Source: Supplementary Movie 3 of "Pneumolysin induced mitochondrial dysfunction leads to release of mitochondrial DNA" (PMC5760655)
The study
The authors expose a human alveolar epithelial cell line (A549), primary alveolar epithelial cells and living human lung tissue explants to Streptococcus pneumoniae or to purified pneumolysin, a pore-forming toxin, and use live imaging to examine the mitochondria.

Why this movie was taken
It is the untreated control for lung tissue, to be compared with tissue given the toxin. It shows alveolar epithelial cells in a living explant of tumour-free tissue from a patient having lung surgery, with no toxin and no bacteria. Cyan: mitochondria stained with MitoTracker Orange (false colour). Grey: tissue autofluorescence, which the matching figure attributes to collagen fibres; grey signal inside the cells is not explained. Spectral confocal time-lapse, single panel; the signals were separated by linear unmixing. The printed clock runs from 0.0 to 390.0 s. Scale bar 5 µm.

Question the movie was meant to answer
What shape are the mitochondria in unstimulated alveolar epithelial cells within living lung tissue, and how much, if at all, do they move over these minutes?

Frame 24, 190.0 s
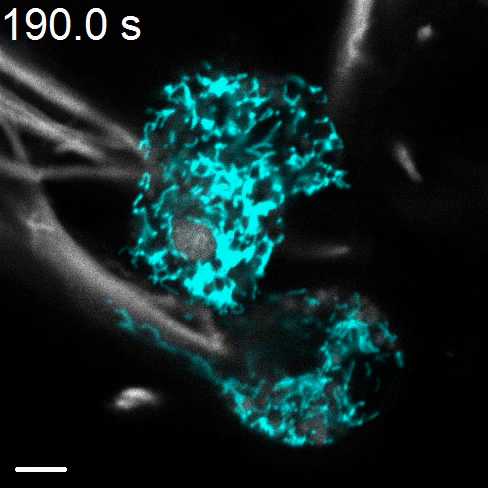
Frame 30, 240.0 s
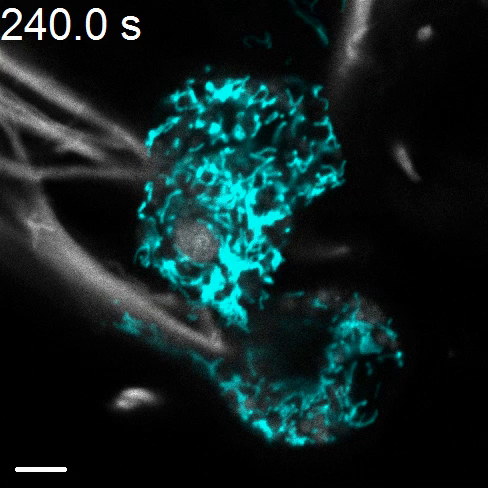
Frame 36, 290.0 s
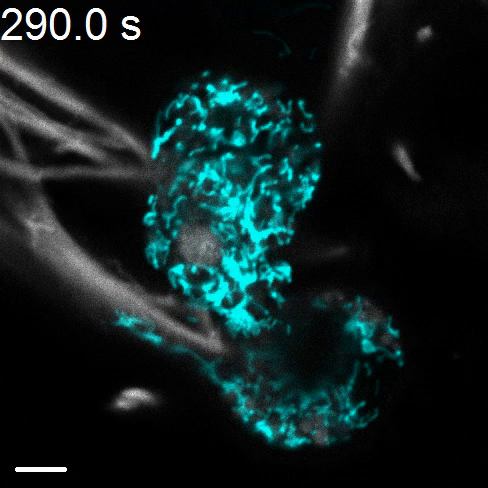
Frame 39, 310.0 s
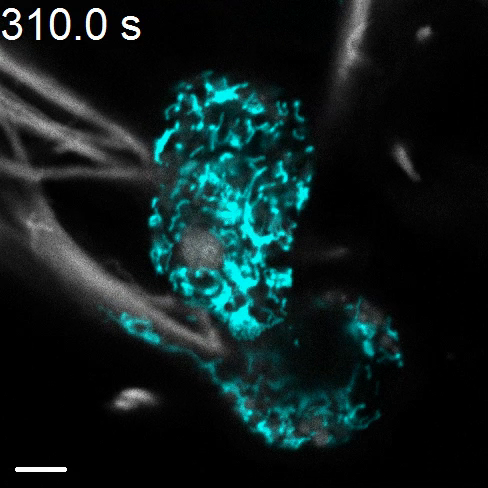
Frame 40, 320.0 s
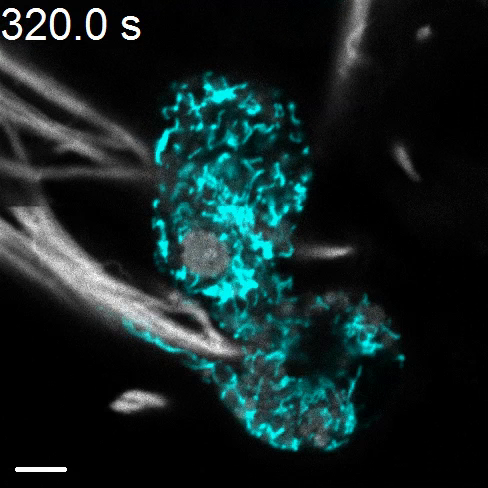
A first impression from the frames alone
Faint mitochondrial threads of a probable third cell take a new arrangement every 10 s. Thin, dim threads appear at 230 s in a region that was dark before. They change position and orientation at nearly every step and are gone by 310 s. Mitochondria in the two labelled cells can be followed between the same frames, so this material moves much faster. It could be a patrolling immune cell, a thin lamella sweeping past, or a loose cell in the air space. The threads look long and undivided despite the rapid motion.

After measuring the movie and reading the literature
A dim third cell probably crawls past
In one movie of living human lung tissue, a few faint mitochondria that appear, bend and leave within about 80 seconds beside two nearly still cells probably belong to a wandering cell crossing the imaged plane, perhaps an immune cell, though no outline, nucleus or marker was seen there.

What is missing comes first: nothing in this movie labels a membrane, nucleus or leukocyte, and there is one event. The identity of the moving object is inferred.

What is seen: several dim mitochondrial threads are absent at 220 s, present at 8 of 8 distinct times from 230 to 300 s, and gone at 310 s. They lie far above noise and appear in luma as well as colour, so they are real. Meanwhile the fibres register almost perfectly. Five of five patches in the two bright cells move 0 to about 3 pixels per step and match at r 0.92-0.99, whereas the threads match at a mean of 0.51. The one focus jump comes in frame 40, after they have gone. Threads fixed at successive depths are therefore excluded as far as this file allows.

The first reader overstated the disorder. One lone thread, 3-5 um long, keeps its shape through three times and plausibly moves about 7 um/min through all eight. Mitochondria in the paper's A549 controls average about 5 um/min, so speed alone does not show a moving cell. Group arrival and departure, and a luma halo of one to two grey levels around the threads, do suggest one. The halo hardly persists once the threads leave, which counts against a large body in the plane.

Movie 4 (pneumolysin tissue) shows that small motile cells occur in these explants. One tracked visitor with a visible nucleus crosses beside an epithelial cell at roughly 20 um/min; a second appears near the end. None was seen in 8 viewed frames of an A549 movie. The visitors' mitochondria look shorter and thicker than the threads of Movie 3, so they need not be the same cell type. A thin process of a resident cell remains the main rival, and my test of a connection to the upper cell failed.

The source paper mentions only epithelial cells here, and Fig. 1E shows other fields. Crawling leukocytes in lung are known. The nearest paper opened reports monocytes crawling on rat alveolar cells at 8.5 um/min (PMC7760852); T cells move in human lung tumour slices (PMC4600956). What remains is an ordinary event, unreported in this paper.

The possible sparing of visitors from pneumolysin is a weak lead: the second visitor has rods (2 of 2 objects), but the first is no more elongated than the damaged epithelial cell's mitochondria.

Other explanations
(a) Thin lamella or process of a resident cell (fibroblast, endothelial, spread epithelial, or one of the two bright cells) moving through the plane: 22%. Fits long thin threads and thin haze; the upper cell does change outline. Against: far dimmer than the bright cells and no connection visible by eye; but the gap test failed, so not excluded. (b) Loose cell or debris tumbling in fluid: 7%. Fits reorientation; against: the thread bends smoothly 270-290 s and the field is still. (c) Fast mitochondria inside a stationary unseen cell: 4%. Speed fits; group arrival and departure fit poorly. (d) Fixed threads at successive depths passing focus: under 2%; focus and registration steady at frames 27-39. (e) Unmixing or codec artefact: under 1%; present in luma.

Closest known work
Nearest, opened: PMC7760852: small CD43+ monocytes isolated with rat alveolar cells crawl on type II cells at 8.5 +/- 4.3 um/min (slow cells 2.3). Same: small fast cells beside alveolar epithelium, similar speed. Differs: rat, culture, marker-identified, mitochondria not followed. PMC4600956, opened: resident CD8 T cells tracked in fresh human lung tumour slices, medians 3.3 (stroma) and 6.5 um/min (islets). Same: endogenous leukocytes moving in resected human lung. Differs: tumour, antibody label. PMC5897731, opened: tubular mitochondria in migrating zebrafish neutrophils. Same: tubular mitochondria in a migrating leukocyte. Differs: fish, transgenic label. PMC5125098, not opened (abstract): pneumolysin lyses human neutrophils. Left as new: only the setting, an unlabelled passer-by seen by its mitochondria in a human lung explant.

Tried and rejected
Two automatic tracks of the Movie 4 visitor failed and were replaced in a check. The thread-to-cell gap test failed. Rejected causes: stage drift, focus drift, duplicate frames, chroma blocking. Withdrawn from my first version: the haze 'outlasts the threads' as real support; visitors with 'rod' mitochondria as a general statement; the epithelial cell's mitochondria as 'all' fragmented. Weakened: 'new arrangement at nearly every step'.

